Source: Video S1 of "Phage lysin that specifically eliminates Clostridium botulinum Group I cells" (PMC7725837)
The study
The authors study CBO1751, a putative phage lysin (predicted peptidoglycan amidase) encoded in a prophage region of Clostridium botulinum Group I strain ATCC3502. They make it as a His-tagged recombinant protein in E. coli and test its activity on C. botulinum and other bacteria, under different pH and salt conditions.

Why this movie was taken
To observe newly germinated cells exposed to the protein. ATCC3502 spores were held in a microfluidic chamber under anaerobic conditions and perfused with TPGY growth medium for 6 h, giving thread-shaped vegetative cells that keep the empty spore coat shell at one end; ungerminated spores are phase-bright. The medium was then replaced by 20 µM CBO1751 in PBS. A buffer control was filmed separately and is not in this movie. Single panel, phase contrast, 100x oil objective, no fluorescent marker. One frame every 20 s; printed clock (min:sec) runs from 00:00 to 43:40. Whether 00:00 is exactly the start of perfusion is not stated. Square dark dots are pillars of the chamber. Scale bar stated as 2 µm, which looks too small for these cells, so treat it as uncertain.

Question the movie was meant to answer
Does CBO1751 have any effect on newly germinated C. botulinum cells, and if so, what and when?

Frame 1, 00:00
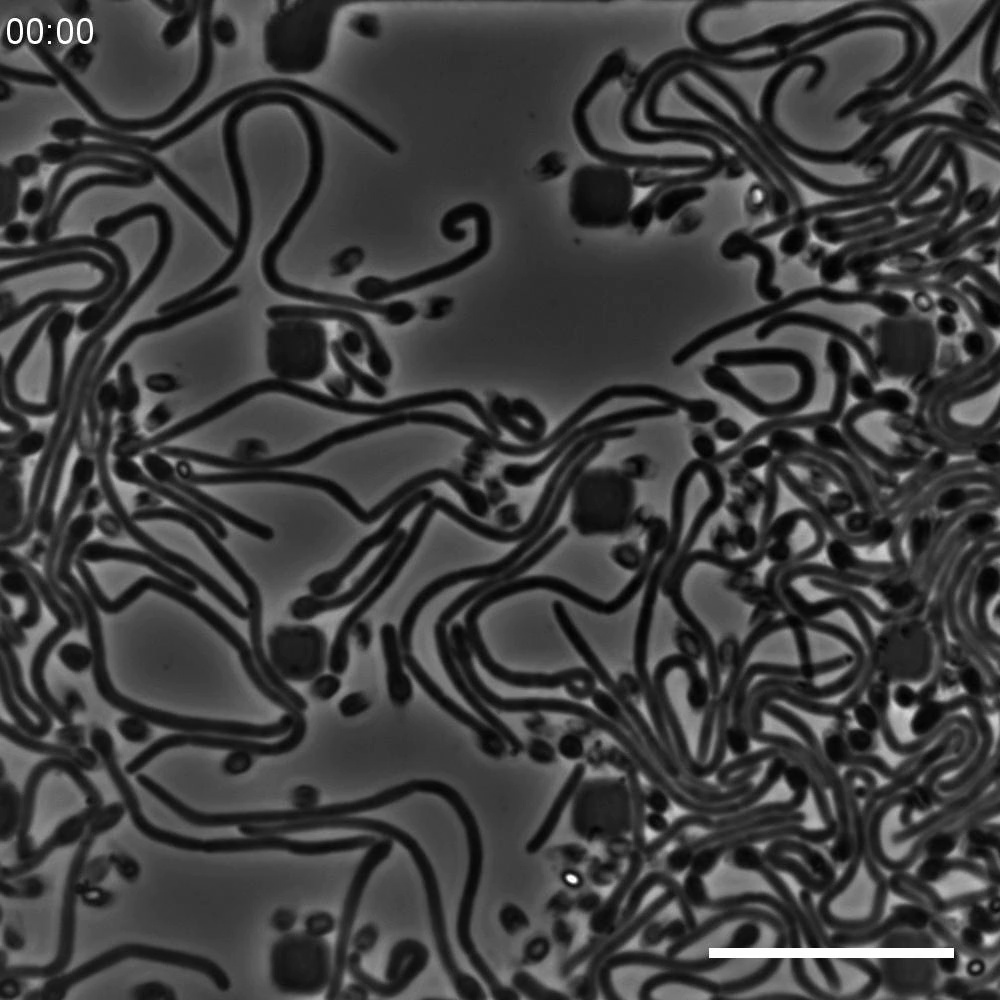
These are young *Clostridium botulinum* cells, about six hours after their spores were given growth medium. Many still carry the spore coat as a dark, swollen cap at one end, with the cell emerging as a long thread. Some dark ovals without threads are probably germinated spores that have not elongated, while the paler shells look like discarded coats. The few phase-bright bodies are still dormant, their cores dehydrated and refractile.

A few threads show slight joints, probably septa, so they are likely chains of cells; most look continuous at this resolution. Their thick peptidoglycan restrains turgor, and growth requires the cell's own hydrolases to open that mesh while new wall is inserted. Phage lysins normally attack this wall from inside at the end of infection. CBO1751, a predicted amidase, would cut between the sugar strands and their peptides. Here it is applied from outside, where no outer membrane blocks access, although ATCC3502 carries a protein S-layer that hinders attachment of this lysin's wall-binding domain (PMC9368847). If the enzyme breaches the wall, turgor should rupture the membrane and the dark cytoplasm should escape, leaving a pale ghost.

For now nearly all threads are evenly dark, smooth-edged and uniform in width, so their cytoplasm and envelopes appear intact. Their loops and coils probably reflect elongation in a crowded, shallow chamber. The greyer look in dense patches is likely overlapping phase halos, not early lysis.

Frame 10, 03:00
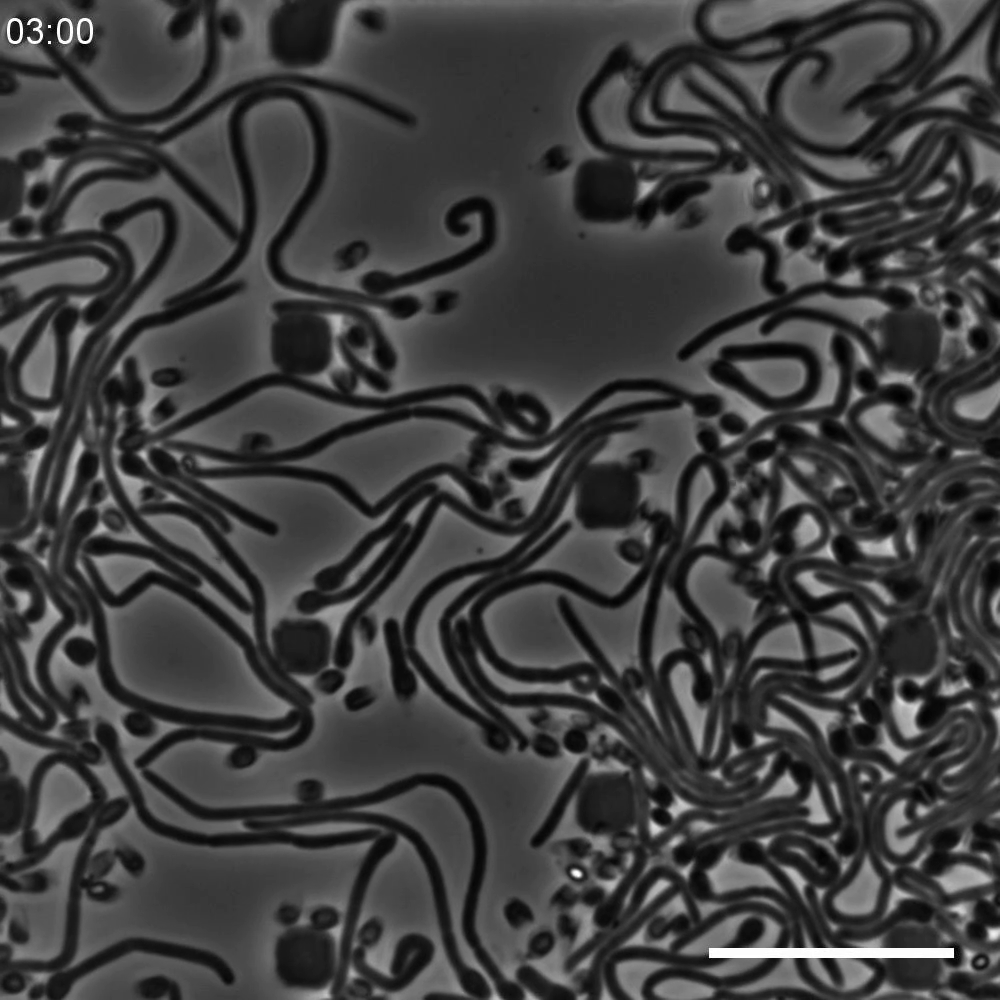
The cells are holding their turgor but already seem to have stopped growing. Over three minutes no thread bursts, pales, bulges or visibly shortens, and the cytoplasm stays dark right up to the tips, so the peptidoglycan is still carrying the load. That does not show that it is uncut. An amidase would have to reach the cells, bind and sever many peptide attachments before the mesh fails, so the damage could build unseen. The enzyme may also not have fully arrived, or these walls may resist it.

The thread with a hooked tip keeps the distance between its coat and its bend to within about 1%, whereas a cell doubling in an hour would lengthen by more than 3% in this time. Loss of nutrients in PBS would explain the arrest, so the buffer has probably already replaced the medium around this cell. One long thread's free end swings slightly away from its loop while keeping its width and darkness, probably pushed by flow or relaxing elastically rather than lysing. The brightest dormant spore also remains refractile.

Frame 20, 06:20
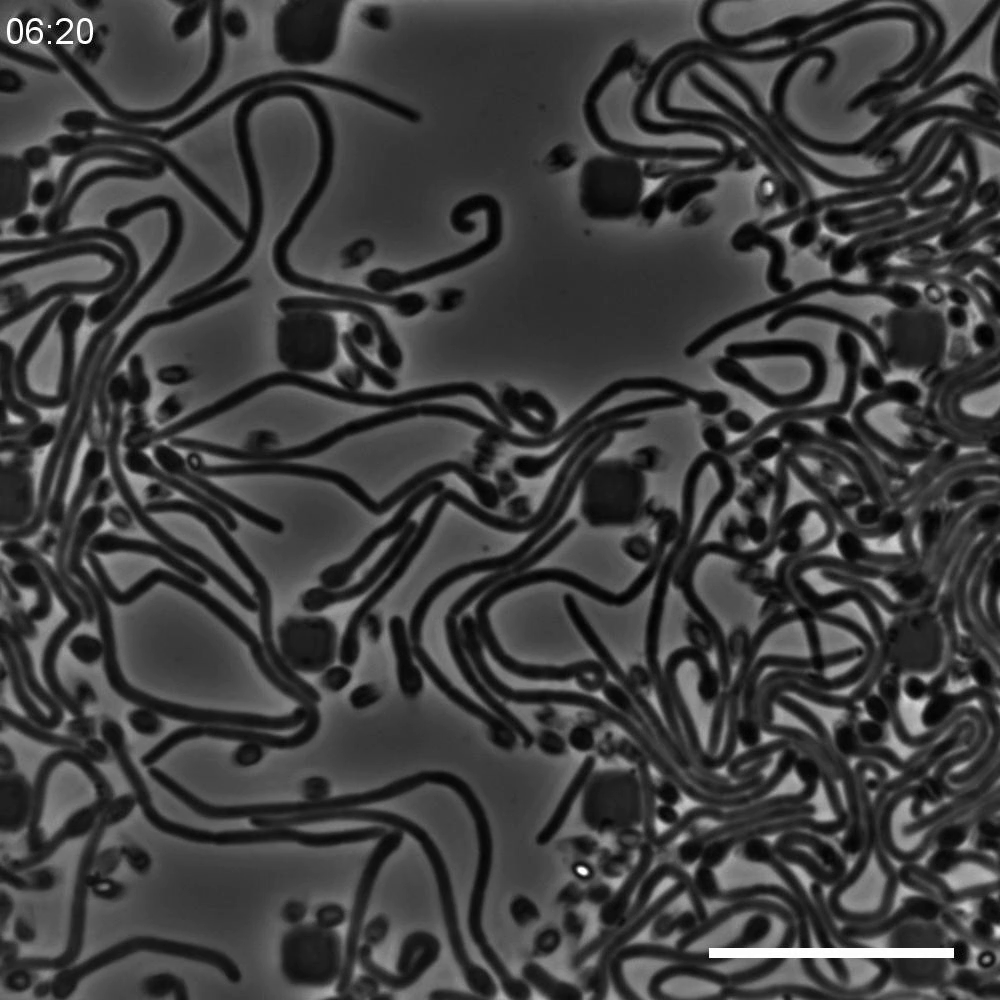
The cells still show no lytic response. After more than six minutes on the clock, the threads remain dark, smooth and even in width to their tips, so their membranes are retaining cytoplasm and the remaining peptidoglycan is enough to contain turgor. A gradual softening and paling of the whole field over about two and a half minutes also blurred the pillars and then reversed at once, so it was focus drift rather than leakage.

Growth stays arrested: the hooked thread still keeps its coat-to-bend distance to within about 1%, and other isolated tips hold their places relative to the pillars. A cell doubling in an hour would have lengthened by about 7% since 00:00. Loss of nutrients in PBS could explain that without any enzyme action, so it is not evidence for CBO1751 activity. Slow penetration through the S-layer, accumulating but still sublethal cuts, and wall resistance all remain possible. CBO1751 is reported to work best at alkaline pH (8.5 to 10.5; PMC8430805), so near-neutral PBS, if that is what was used, could also slow it.

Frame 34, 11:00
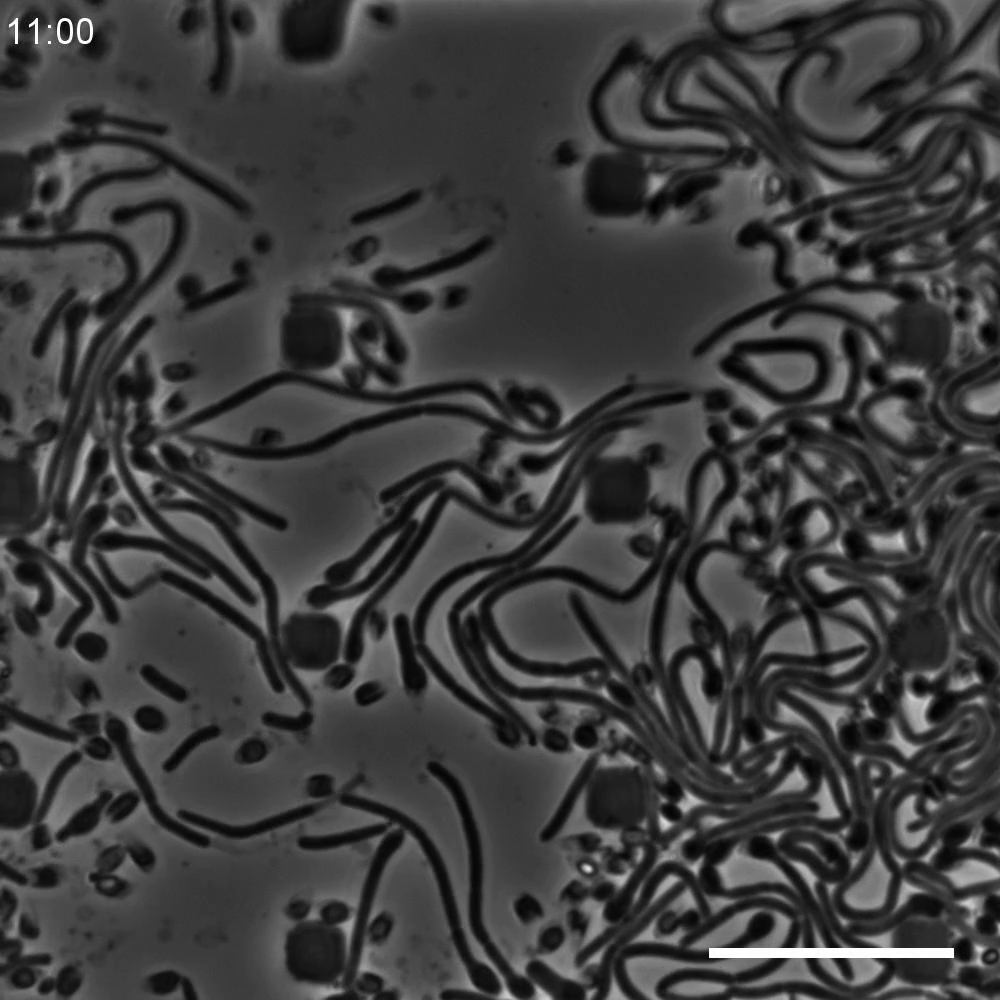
The cells have begun to lyse, one compartment at a time. The first stretches of thread lose their dark cytoplasm at 07:00 and 07:20 on the left side of the field; several more follow by 08:00, and losses multiply by 11:00. The large loop is now mostly gone, and the hooked thread has lost its curl but kept the straight part attached to its coat. In one long thread the lost stretch ends at joints that were already visible, so these are septa between sealed cells, and one cell can burst while its neighbour holds. Fine debris and pale remnants mark the gaps, fitting wall failure under turgor followed by rapid content loss.

Not every cell bursts outright. The tail of the large loop pales at 09:20, and by 09:40 dark spheres lie in its place, the largest clearly wider than the thread had been. These are probably protoplasts that escaped or rounded up once the wall no longer imposed a rod shape. Two small spheres nearby merge into one between 10:40 and 11:00, which an intact wall would prevent.

Minutes of apparent integrity followed by sudden loss suggest wall cuts accumulating to a threshold, as expected for an amidase, although starvation-induced autolysis cannot be excluded here. The crowded cells on the right remain largely intact, probably because enzyme arrives later or is bound by other walls first.

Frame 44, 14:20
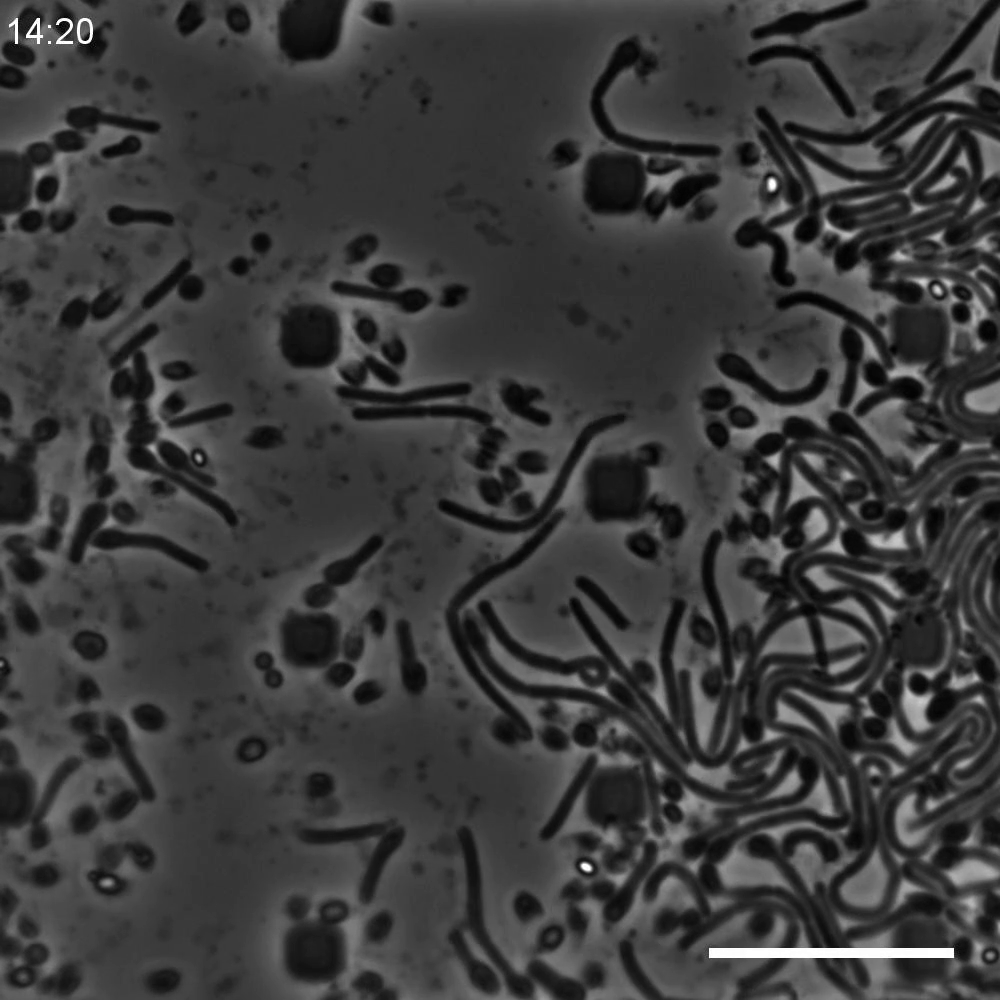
Lysis is now spreading through the population, cell by cell. On the left, most long threads are reduced to isolated dark rods or short stubs on their spore coats. In the long thread crossing the open area, an internal stretch disappears while both flanking pieces stay dark, and the coat-attached piece later shortens again. These stepwise losses support successive rupture of septated compartments rather than gradual leakage along one shared cytoplasm. Faint strips sometimes linger briefly where cells were, probably collapsed walls, before dispersing.

A second rounding event occurs beside a pillar on the left, where a dark rod is replaced by two spheres within 20 seconds at 11:40. Both become paler in the centre from 13:00 without bursting, so these probable protoplasts may be losing solutes, although a small focus change at that moment adds to the effect.

Losses have also reached the upper right, where large loops have opened, while the densest mats still hold. This advance fits delayed enzyme delivery or depletion by intervening walls, but uneven medium exchange could also stagger starvation-induced autolysis.

Several dormant spores remain phase-bright; their protected cortex and dehydrated core probably make them resistant. They look brighter mainly because focus improved. Remaining coats do not indicate surviving cells, since the tough shells can outlast their occupants.

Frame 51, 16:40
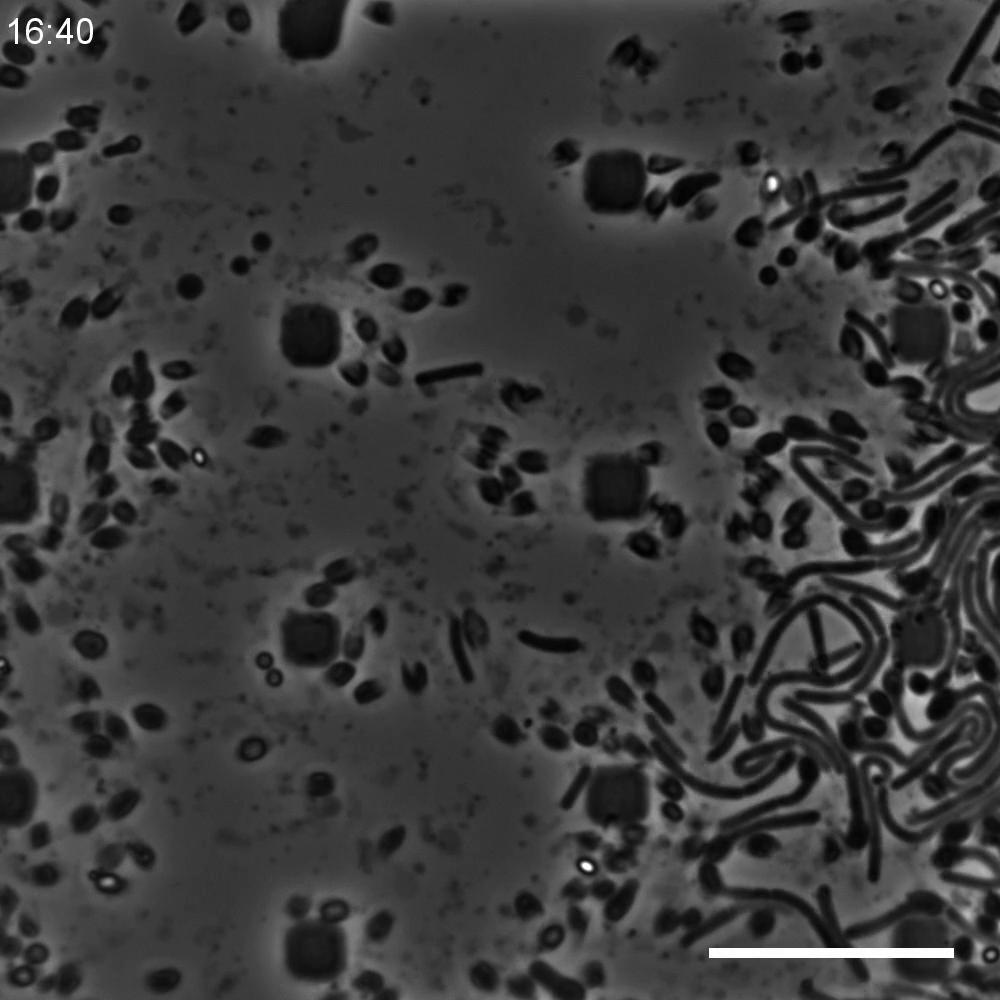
The cells exposed earliest are now almost all lysed, and the wave of lysis is eating into the dense mats. Toward the left, many coat-attached stubs and short rods were still dark at 15:20, but nearly all had vanished by 16:00, leaving spore coats and fine debris. This continues the steady loss of the preceding minutes, so the last cells there were slower to fail rather than truly resistant.

At the mat's edge, cells drop out at free ends and inside loops, freeing intact neighbours as short rods that shift or drift. Pale smudges remain where some cells burst, probably spilled contents or collapsed envelopes. The innermost mat still holds. Crowding alone does not set the order, because tightly packed threads at the far left lysed early; distance across the chamber matters too, which fits enzyme or buffer reaching one side first.

More cells round up instead of bursting. A bent thread near a coat in the upper right is replaced by two unequal dark spheres at 14:40, and the short curled cell beside the dormant spore becomes two more between 15:00 and 15:20. Because each conversion takes no more than 20 seconds, these are probably protoplasts released as the wall gave way, briefly protected by the salts in PBS. The dormant spores remain bright.

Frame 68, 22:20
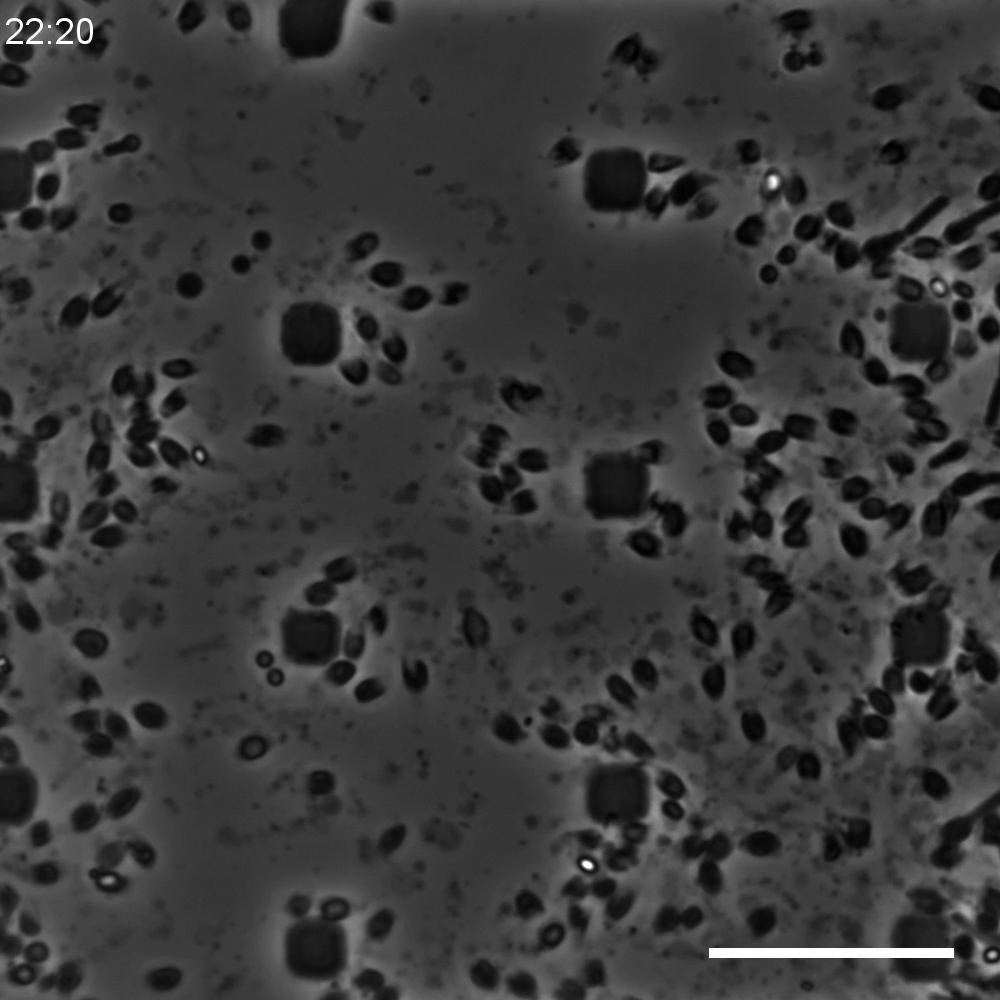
The dense mats have now lysed almost completely, so the cells on the right died later but were not spared. The losses were fastest at first: by 17:40 most outer loops had broken into isolated rods or disappeared, and the inner coils followed over the next few minutes. Half of the eventual loss was reached near 11:20 in the leftmost quarter of the field but only near 17:10 in the rightmost. Single survivors kept their dark cytoplasm until they vanished. The two arms of a hairpin were intact at 19:40, one was gone at 20:00 and the other at 20:20, while a curved cell beside a pillar shortened before disappearing by 22:20. This again fits separate compartments reaching wall failure at different times.

The front reached cells that had held for over 15 minutes, consistent with enzyme arriving late or being soaked up by outer walls. Autolysins activated by starvation or released from burst neighbours could also contribute.

Only a few rods, mostly coat-attached, remain at the far right. The spheres seen to replace threads earlier persist, so these probable protoplasts are osmotically stable in PBS for at least several minutes. Dormant spores stay refractile, and the emptied coats remain in place amid fine, probably cellular, debris.

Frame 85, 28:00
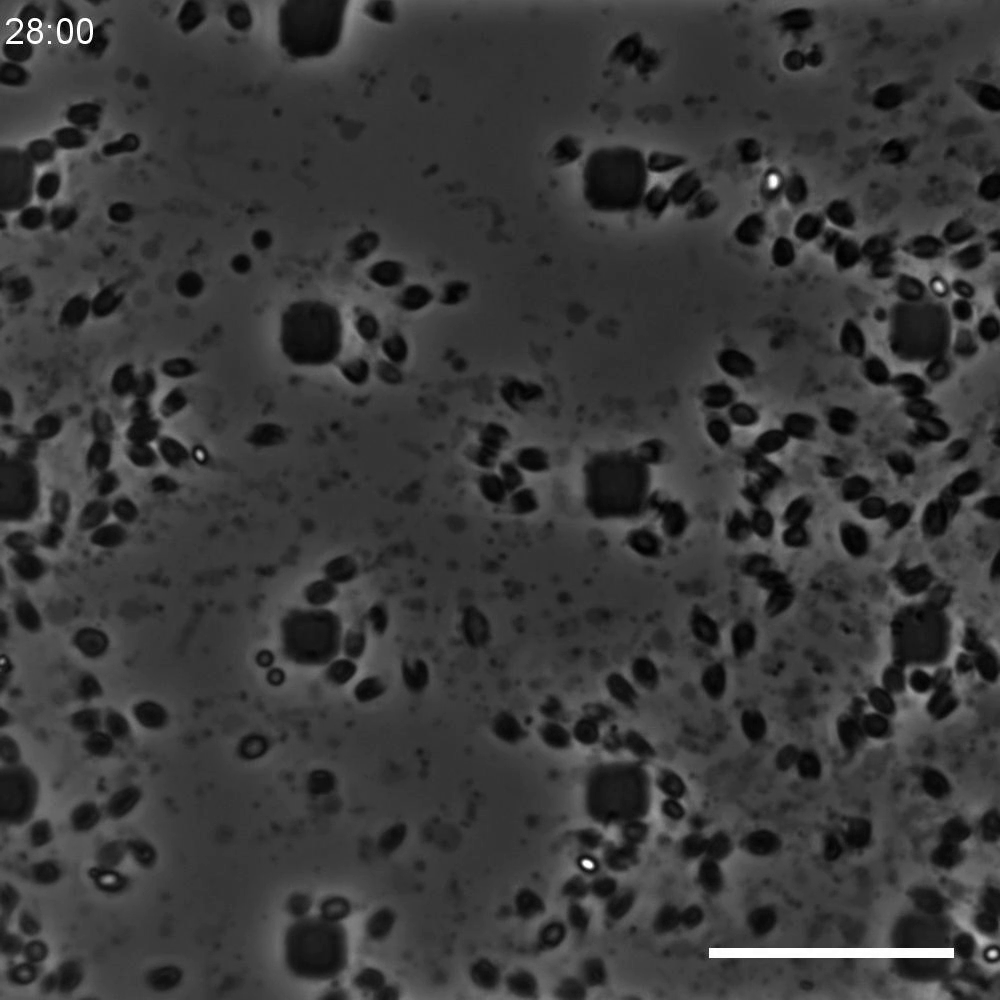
The last visible emerged cells have now lysed. On the far right, two rods had already gone or shrunk back to their coats by 24:20. Of the two larger coat-attached cells above the pillar, one had vanished by 23:20, while the other lost the part joining it to its coat at 24:40, leaving a free dark rod that disappeared by 26:00. The final loss is a coat-attached thread at the lower right edge, which fades at 26:20 and is gone at 26:40. Neighbouring compartments thus still fail separately, even at this late stage.

The two dark spheres that replaced the curled cell move together, form a dumbbell by 26:00 and become a single larger, rounded body by 26:40. This looks like membrane fusion, which an intact wall would prevent, and it strengthens the protoplast reading more than ten minutes after the spheres formed. The separate spheres on the left stay dark and unchanged, so they retain their contents, while the paler-centred pair beside the left pillar also persists without bursting.

Dormant spores remain refractile, and empty coats persist.

